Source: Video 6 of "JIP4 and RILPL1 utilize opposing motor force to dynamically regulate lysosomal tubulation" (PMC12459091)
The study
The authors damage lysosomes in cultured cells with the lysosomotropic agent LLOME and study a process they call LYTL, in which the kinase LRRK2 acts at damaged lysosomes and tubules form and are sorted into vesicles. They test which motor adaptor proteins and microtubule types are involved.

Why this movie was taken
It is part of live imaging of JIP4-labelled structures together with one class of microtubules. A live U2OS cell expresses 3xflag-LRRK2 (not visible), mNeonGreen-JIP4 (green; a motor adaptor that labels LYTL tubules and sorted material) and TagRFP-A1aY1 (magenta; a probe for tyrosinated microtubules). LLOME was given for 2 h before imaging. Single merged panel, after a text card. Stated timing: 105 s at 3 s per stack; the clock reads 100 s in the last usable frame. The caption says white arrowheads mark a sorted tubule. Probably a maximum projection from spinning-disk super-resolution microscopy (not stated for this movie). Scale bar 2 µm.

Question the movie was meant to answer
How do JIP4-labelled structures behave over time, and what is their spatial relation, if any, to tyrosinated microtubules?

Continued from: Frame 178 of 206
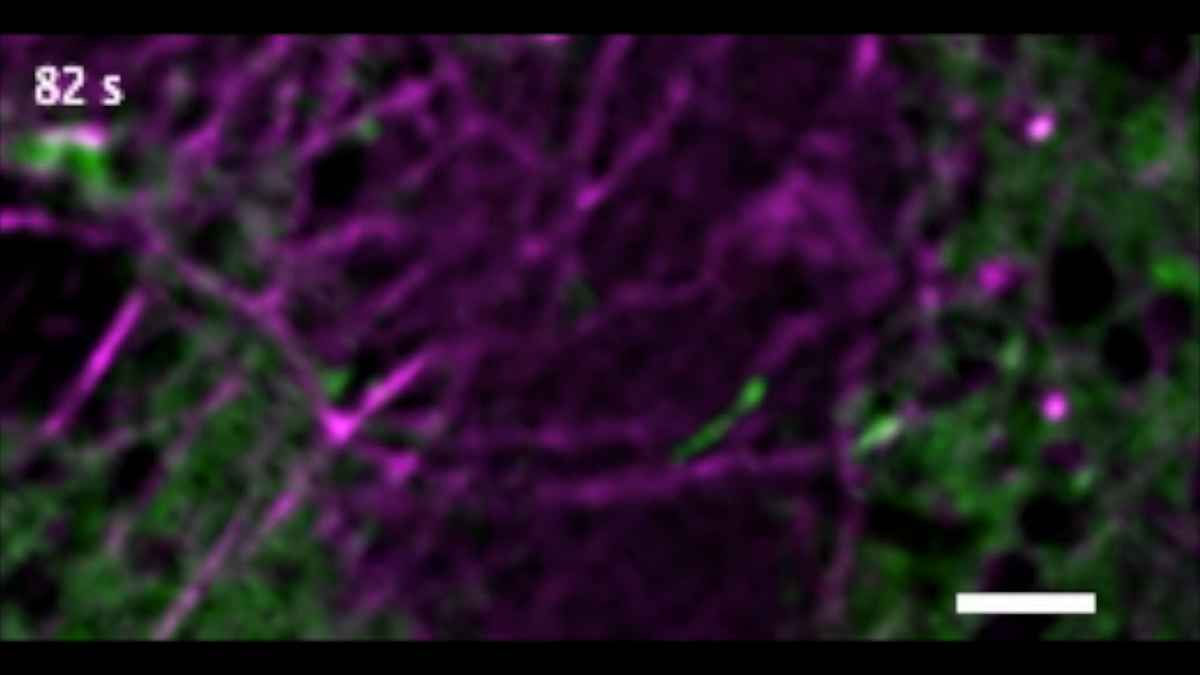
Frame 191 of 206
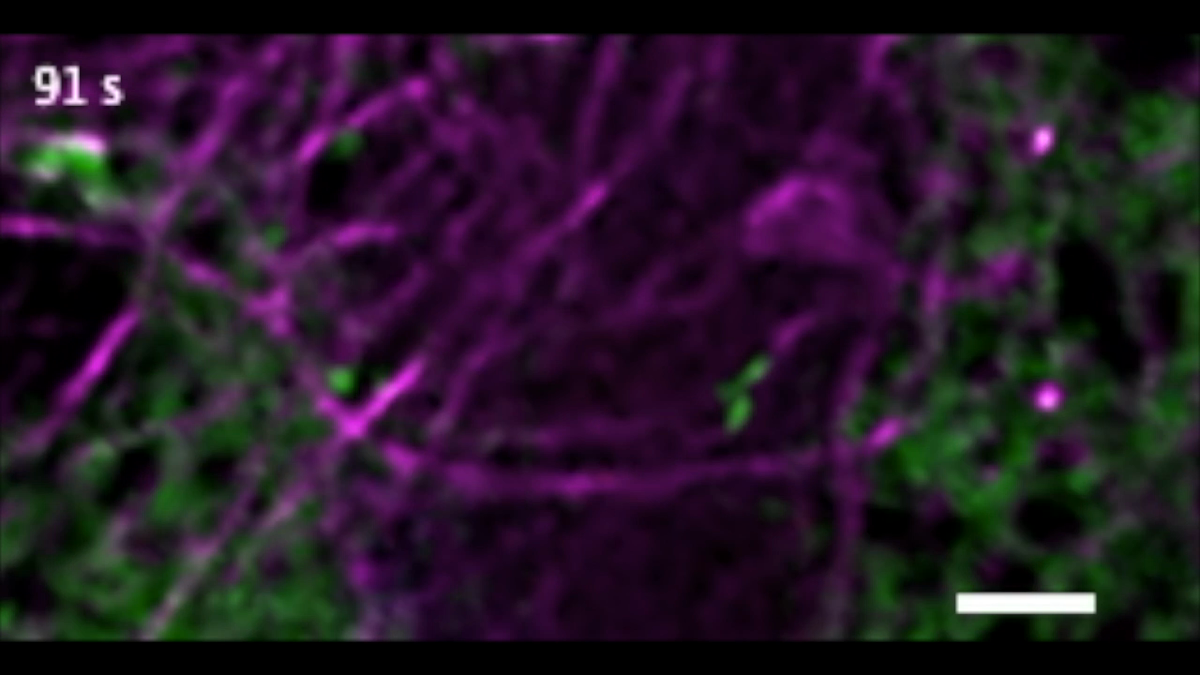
The front JIP4 carrier remains engaged with its oblique tyrosinated filament at one end while its other end changes hold. Its far tip barely moves until 88 s, slipping back only about 0.2 µm, while the near end slides and swings toward the faint labelled filament that runs beside the original track, bending the rod where the two directions meet. At 88 s JIP4 is gathered into two swellings, one on each filament, with a thin neck between them, as if the membrane were being stretched between two tracks. By 91 s the far tip has advanced about 0.5 µm along the oblique filament and the near end has swung in by about 1.4 µm, so the carrier folds into a compact V. Release of the near end while motors hold or pull the far tip would explain this. The neck could mark a site of further fission, but the lobes still touch.

The other piece leaves the edge of the nuclear region by 85 s. A JIP4 body about 2 µm farther into the cytoplasm could be it, at 0.7 µm per second, but other JIP4 bodies lie nearby and it cannot be followed further. Tubulin persists along the site it left, at a similar angle, supporting the earlier reading that the piece was on a labelled track there.

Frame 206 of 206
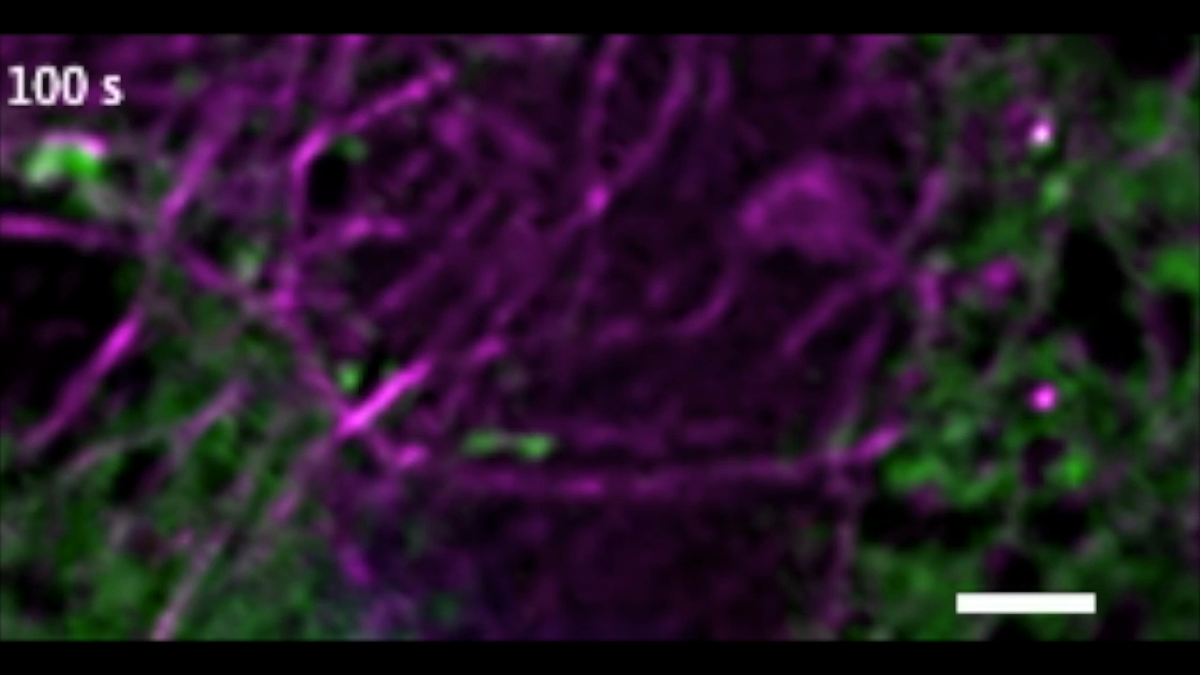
The larger JIP4 carrier leaves its oblique track and runs back the way it came, now on a different tyrosinated filament. By 94 s its near end lies on the faint filament beside the original track while its other end still points along the oblique one. It then straightens and slides along this second filament, at about 0.4 µm per second to 97 s and 0.6 µm per second to 100 s, motor-like speeds, staying 1.2–1.3 µm long and stopping short of the tubulin node by about 1 µm in the last stack. Tubulin under it is modestly stronger than to either side, and the filament remains visible behind it. The reversal could reflect a switch between dynein and kinesin, or one motor type on an oppositely oriented microtubule.

A small JIP4 spot appears on the oblique filament at 94 s, roughly 1 µm beyond the V's former tip. The carrier's signal falls by about as much as the spot holds, which favours a second fission, but it recovers by 100 s, so a separate vesicle is possible. The spot is gone from there by 97 s, when a JIP4 spot lies about 2.3 µm farther on at the nuclear edge; if it is the same one, it moved at nearly 0.8 µm per second.

Across the movie, repeated bending, running and switching along labelled filaments supports transport on tyrosinated microtubules, without showing that they are required.

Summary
In LLOME-damaged cells, earlier work shows that LRRK2 phosphorylates Rab GTPases, which bring JIP4 to lysosomal membrane. JIP4 can bind kinesin-1 and dynein–dynactin, so it can link tubules to microtubules [PMC13499124]. This U2OS cell already held a JIP4 tubule about 2.8 µm long at 1 s, so its formation and probable release from a lysosome were not seen. Until about 16 s the tubule bent and relaxed between apparent attachments to tyrosinated filaments; a sharp corner opened at 13 s as the filament ending on it lost contact. Its tip then came free, and the lower end led it slowly along a curved filament, at about 0.1–0.2 µm per second, with a pause just before a crossing (25–31 s) that it had passed by 40 s. Once its rear cleared a bend (46–49 s), it ran along the long filament over the probable nucleus, peaking near 0.7 µm per second at 52–55 s before nearly stalling. Between 61 and 70 s it appeared to divide. One piece continued toward the far cytoplasm; the other shuttled on an oblique filament, folded by 91 s, then ran back on a neighbouring filament at 0.4–0.6 µm per second until 100 s.

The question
The movie answers this partly. The behaviour of one carrier is clear: it bends, pauses, runs as a whole, probably divides, and reverses. Its spatial relation to tyrosinated microtubules is well supported, because it follows a curved filament (frames 80–118) and then the line of a long one, labelled before it arrived (frames 135–148), over several micrometres. Chance overlap is unlikely there. Evidence is weaker for the oblique filament (frames 161–191), where overlap is clear only around 73 s, and moderate for the return run (frame 206). In a companion movie, sorted JIP4 material in a nocodazole-treated cell shifts only about 0.3 µm in nearly 3 min, so long-range movement probably needs microtubules in general. Preference is a different matter: in U2OS cells most microtubules are tyrosinated and bind A1aY1 [PMC7659708], so a carrier on any microtubule would usually overlap this label. One carrier, a likely projection and no labelled detyrosinated microtubules mean that preference, requirement and motor identity remain unknown.

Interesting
1. The carrier sped up several-fold after its rear cleared the bend. The filament there had been bowed about 0.2 µm toward the nucleus and moved back as the carrier left. Rear attachments may act as brakes that load the microtubule. Moderately confident. Test: cut the rear or the filament with a laser, and image faster with simultaneous channels.

2. Apparent division coincided with the front turning toward another filament, and JIP4 was shared about equally between the pieces. Motors pulling on two tracks could break the membrane, making crossings sites of further sorting. A sorted tubule in the vehicle-treated cell of the nocodazole movie also comes apart into separate pieces, so division may not be rare. Fairly confident of division, since the pieces later separated widely; unsure of the cause. Test: add a general membrane label to detect a JIP4-free neck, score fission at crossings across many carriers, and inhibit dynein or kinesin-1 acutely.

3. The larger piece reversed while moving to a neighbouring filament. This could be a motor switch, or the same motor on an oppositely oriented microtubule. Fairly confident of the reversal, not of the mechanism. Test: map polarity with EB3 comets during carrier imaging, and use JIP4 mutants unable to bind one motor.

